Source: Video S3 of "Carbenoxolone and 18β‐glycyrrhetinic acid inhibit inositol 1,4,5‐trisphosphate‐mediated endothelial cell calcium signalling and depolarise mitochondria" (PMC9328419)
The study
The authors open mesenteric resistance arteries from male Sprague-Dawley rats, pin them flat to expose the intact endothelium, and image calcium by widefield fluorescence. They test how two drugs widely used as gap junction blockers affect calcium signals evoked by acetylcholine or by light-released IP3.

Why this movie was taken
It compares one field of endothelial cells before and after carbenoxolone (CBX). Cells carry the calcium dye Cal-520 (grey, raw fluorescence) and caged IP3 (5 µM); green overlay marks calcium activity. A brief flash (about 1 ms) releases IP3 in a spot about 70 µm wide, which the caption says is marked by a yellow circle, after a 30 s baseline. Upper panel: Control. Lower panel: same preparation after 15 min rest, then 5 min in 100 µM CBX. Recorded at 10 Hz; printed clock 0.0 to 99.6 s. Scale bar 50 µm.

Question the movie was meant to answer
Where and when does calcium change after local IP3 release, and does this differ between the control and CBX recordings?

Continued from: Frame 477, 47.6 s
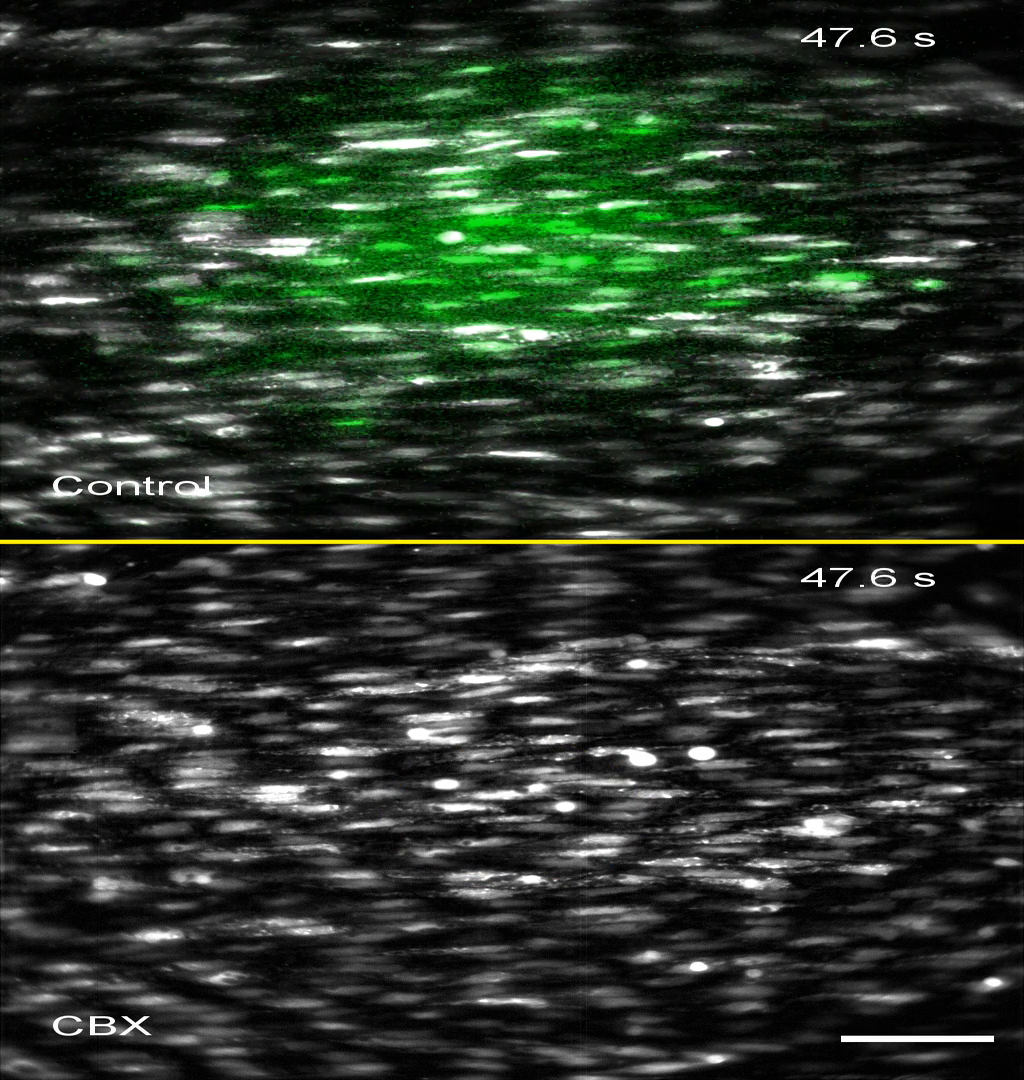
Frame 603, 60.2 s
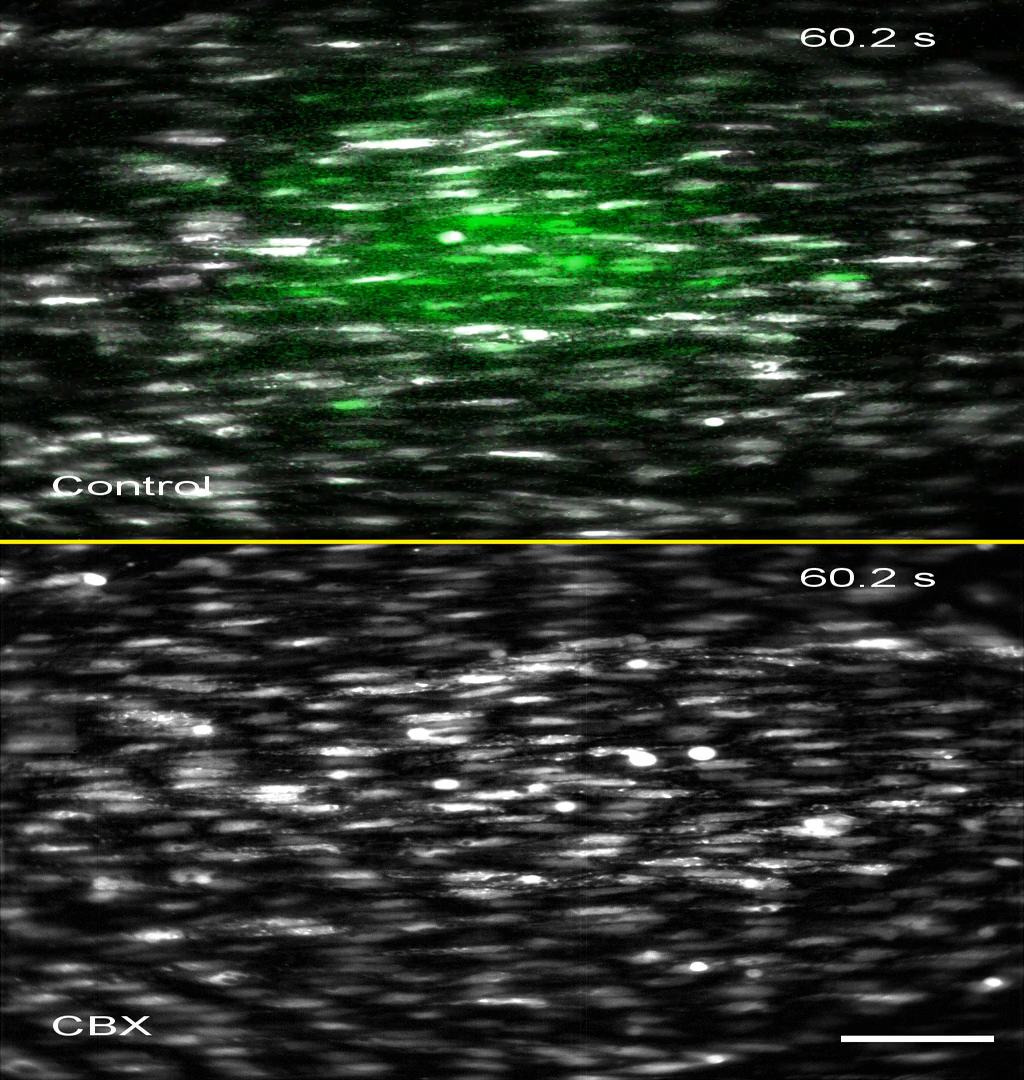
In the control sheet, the margin cells that oscillate are slowing down, and the core stops losing calcium. Beyond one end, the nearer of the two lit cells is weak by 49.6 s and strong again at about 59.5 s, its fourth release; the gaps between releases have lengthened from about 6.5 to 13 s, while its farther partner stays dim. Slower store refilling or falling IP3 would each stretch the interval.

On the quieter flank, the narrow cell fades by about 50 s, activity appears slightly farther out at 54-56 s, then the cell roughly 25 µm back toward the spot, which had fired twice before, responds by 60.2 s. This reversal fits repetitive firing at each cell's own pace better than a single outward relay, though coupling could still influence timing.

The active area contracts, and core overlay falls to about half its early level near 54 s, then edges up by 60.2 s. Store-operated calcium entry to refill the emptied stores could begin to outweigh the pumps there.

After CBX, all cells remain silent, 29.6 s after control release began, making a merely delayed response very unlikely.

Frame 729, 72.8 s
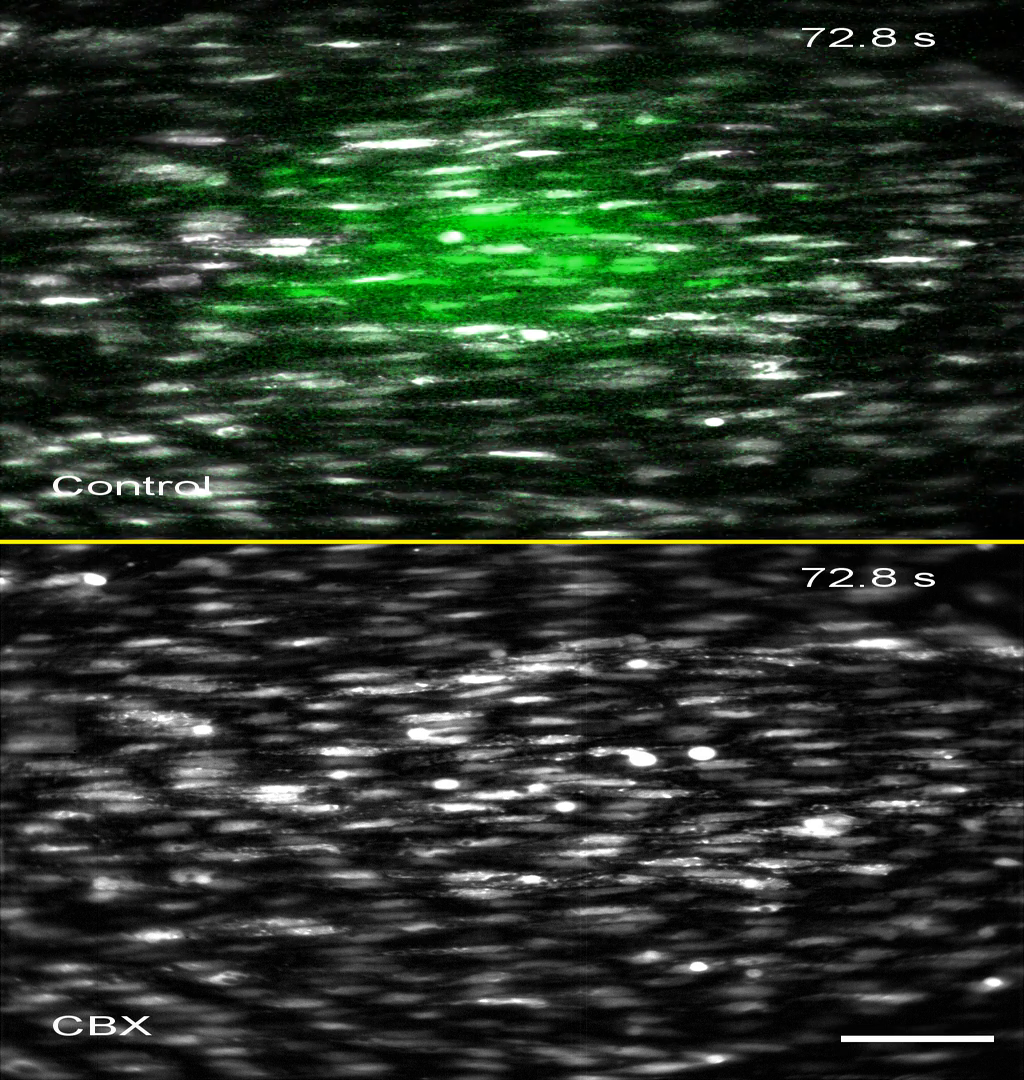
In the control sheet, the calcium response is separating into two behaviours: the flashed core is gaining calcium signal again more than 30 s after the flash, while margin cells produce brief signals and fall quiet. On the quieter flank, the cell lit at 60.2 s fades within about 4 s as a faint patch comes and goes farther along the cell axis. The repeating cell beyond one end weakens, shows a small rise near 64 s, then fades. On the responsive side, cells that fired before do so again at about 62, 65 and 68 s, more weakly, against shrinking diffuse activity.

The core overlay climbs smoothly by about a quarter between 60.2 and 72.8 s. Entry through store-operated channels could outweigh the pumps in cells whose stores were emptied most, while margin cells may lack enough IP3 to keep releasing. Photodamage, or focus drift altering the ratio to baseline, could also contribute, and a faint rise far from the spot shows that some drift is present.

After CBX, all cells remain silent, 42 s after control release began.

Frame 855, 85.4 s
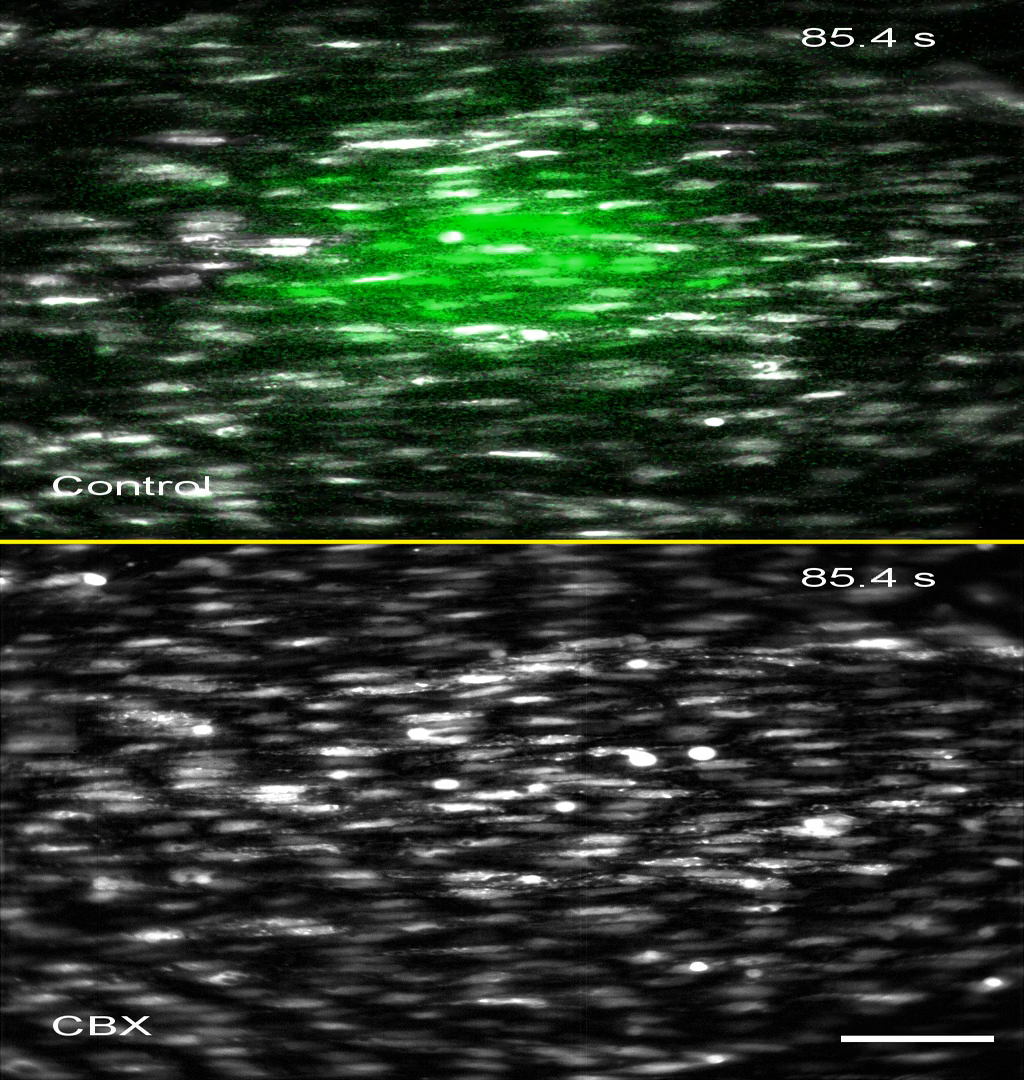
In the control sheet, the flashed core shows a slow secondary calcium rise rather than recovering, nearly 55 s after release began. Its overlay strengthens by almost a fifth between 72.8 and 85.4 s in the same central cells, with no clear oscillation. Because IP3 is usually degraded within seconds to tens of seconds in other cells, continued calcium entry or impaired clearance is more plausible than lingering IP3 alone. The strongest increase is confined to the flashed region, which sheet-wide focus drift would not predict, though drift or out-of-focus light could account for some of it. The authors' companion control recordings also show a late central rise, so it is not peculiar to this artery.

Margin cells still produce isolated signals. Beyond one end, a small patch is visible at 79.2 s and gone by 81.2 s; beyond the other, the repeating cell is active again at about 81-83 s and weakens by 85.4 s. With quiet cells between them and the core, these look more like local firing than an advancing wave, and their recovery shows that clearance works there.

After CBX, all cells remain silent.

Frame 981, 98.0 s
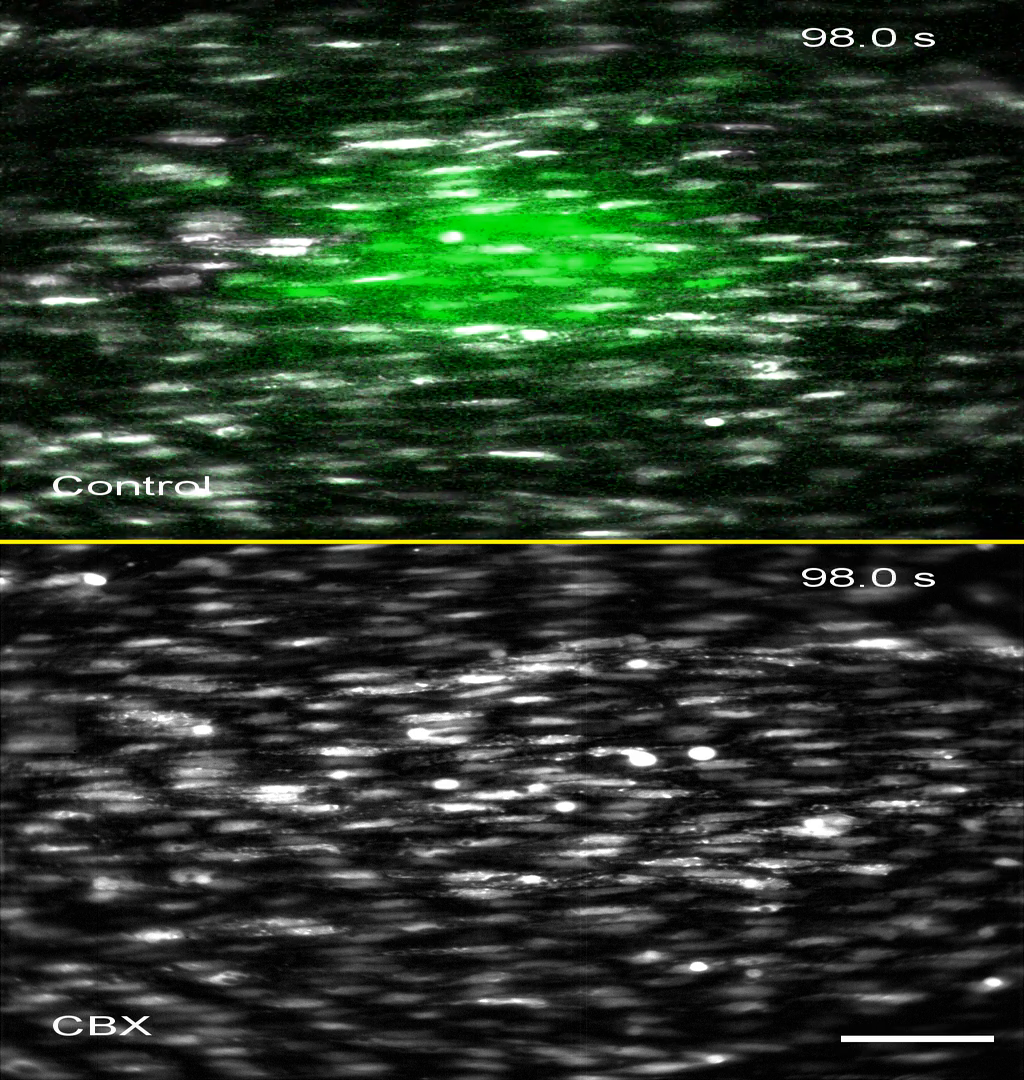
In the control sheet, the secondary rise in the flashed core levels off by 98.0 s, about 67 s after release began, with no clear oscillation or recovery. So long an elevation suggests continued entry or impaired clearance in the most strongly stimulated cells, possibly with photodamage, though focus drift could still inflate it. The margin still works by brief local release: a cell tens of micrometres off one flank, absent at 87.6 s, is lit at 89.6 s and fading by 91.6 s, and the cell beyond one end that lit at 79 s does so again at about 92 s. With quiet cells between them and the core, this is probably each cell's own firing rather than spread.

After CBX, no cell has responded, flashed or not. Because the flashed cells themselves fail, spread was never tested and the silence cannot be read as gap junction block. Run-down is unlikely: in the authors' drug-free companion recording, a second uncaging 30 min after the first again fired the flashed cells and spread almost as far. CBX probably impairs IP3-evoked release itself; it is reported to inhibit IP3 receptor activity and depolarise mitochondria (PMC12243451), and endothelial IP3 signals need mitochondrial ATP (PMC6341391). Weaker uncaging in this particular run is not excluded.

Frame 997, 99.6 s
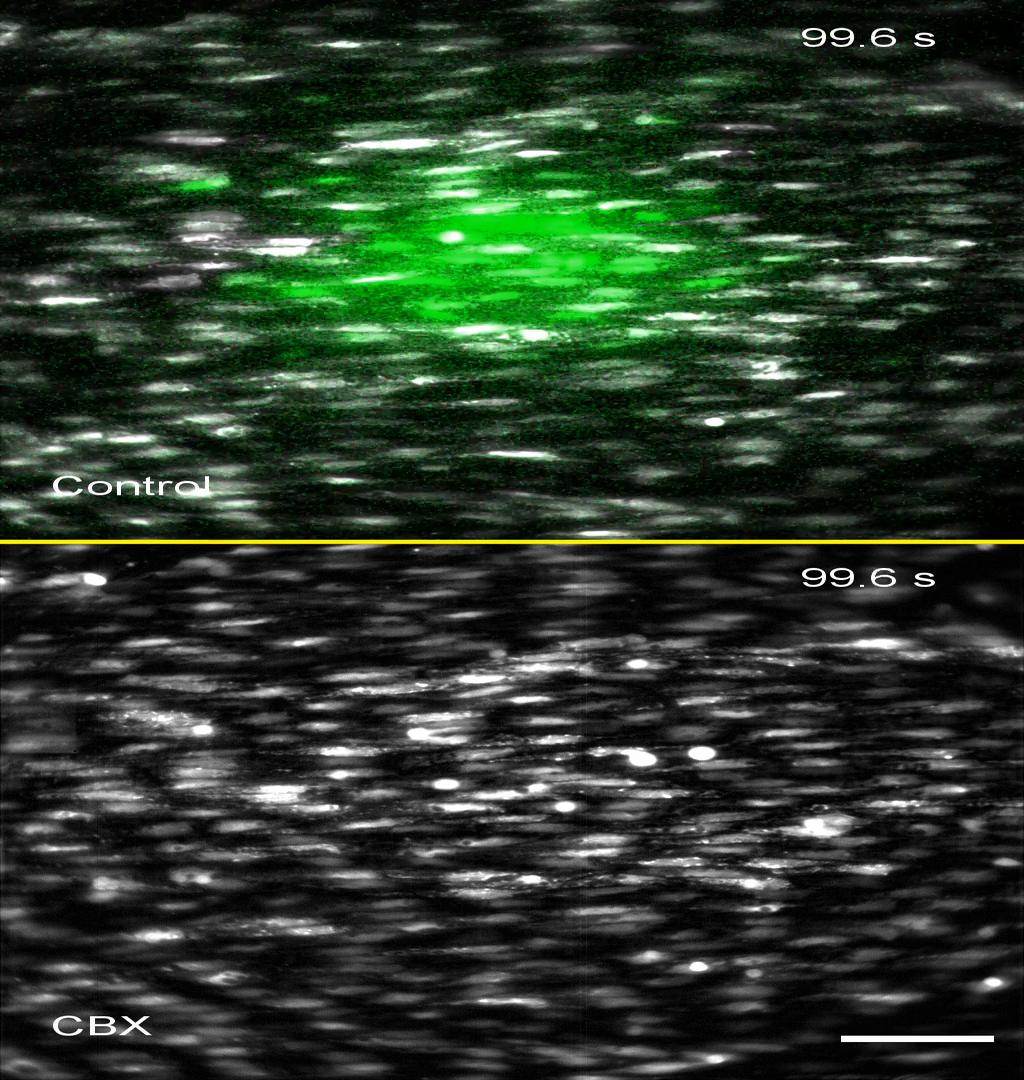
In the control sheet, margin cells are still able to release calcium almost 70 s after the flash. One cell tens of micrometres beyond the end of the spot, only faintly active at 98.0 s, brightens steadily through 98.8 s and is strong by 99.6 s. Its signal rises in place, and no wave travels to it from the core; the weakly active patch between them hardly changes. Local firing from the cell's own refilled store is therefore likelier than fresh spread from the spot, although residual IP3 or coupling could have primed it. The core plateau does not change, so the recording ends before showing whether those cells can recover.

After CBX, the sheet stays silent to the end, lacking both the evoked response and the scattered late firing seen in control. That is consistent with a broad loss of IP3-driven release, but if control's late firing was itself a consequence of the flash, its absence adds no independent evidence.

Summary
The mesenteric artery endothelium is a sheet of aligned cells whose endoplasmic reticulum releases calcium when IP3 opens its receptors. In intact arteries this calcium relaxes the underlying muscle. Both recordings rested without overlay until 29.8 s, when one control cell outside the future spot became faintly active, so caged IP3 caused no detectable general release. In control, the flashed cells released calcium almost together between 30.4 and 30.6 s, as expected if each received IP3 directly. From 30.8 s neighbours joined in a patchy order while the active area widened at about 60 µm/s, slowing after 31 s. Recruited cells probably released their own stores. Many margin cells then oscillated: a second round peaked near 37.6 s, and individual cells fired up to several times, typically 8-13 s apart, some still active at 99.6 s. The core fell to about half its early overlay near 54 s, then rose again from about 57 s. After CBX, no flashed or surrounding cell showed overlay through 99.6 s. CBX probably impairs a step needed for IP3-evoked release, although failed uncaging in that run could produce the same silence.

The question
The movie answers where, when and whether the recordings differ clearly; it answers why only partly. In control, calcium rises inside the spot by 30.6 s (absent at 30.4 s), outside it by 30.8-31.0 s, and over a wider area by 36.0 s, with scattered, often repeated margin firing afterwards. The CBX recording shows no response anywhere at any sampled moment. Only the overlay reports change, because the grey image behind it is a still; it hides activity in the very brightest cells and presumably below a display threshold. Gap junction block alone does not explain failure in directly flashed cells, and spread could not be tested without an initial response. Control always came first, but the authors' drug-free companion movie shows a second uncaging working after 30 min in another preparation, so run-down is unlikely. Their TMRE movie shows punctate mitochondrial contrast dissolving within about two minutes of CBX but not in the drug-free panel. Loss of mitochondrial ATP abolishes local IP3-evoked signals in this endothelium (PMC6341391), and CBX is reported to inhibit IP3 receptor activity and depolarise mitochondria (PMC12243451). Proof that IP3 was freed after CBX is still missing.

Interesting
First, the early spread is unlikely to need gap junctions. Its speed is close to the 70-73 µm/s reported in intact arteries, where the connexin peptide Gap27 changed neither response nor spread and Gq inhibitors stopped it, pointing to IP3 remade in each cell (PMC12243451). At 36.0 s the response reaches equally far along and across the cell axis once the stretched display is corrected, so cell alignment does not steer it. Stray light could still contribute at the farthest cells. Confidence is moderate; Gq block and smaller spots in this preparation would test it.

Second, the core's late rise could mean calcium entry or impaired clearance. Its strongest part is confined to the flashed region and it recurs in companion controls, which supports a local cause. Faint overlay also creeps over the far field, so drift adds something, and light damage is not excluded. Confidence is moderate that the rise is local and low about its cause. A ratiometric indicator, calcium-free solution and store-operated channel block would help.

Third, bright rounded bodies are more numerous in the CBX recording from the start, roughly 17 against 4. They could be stressed cells or trapped debris; a link to CBX is uncertain. Viability dyes with time-matched vehicle controls would distinguish these.

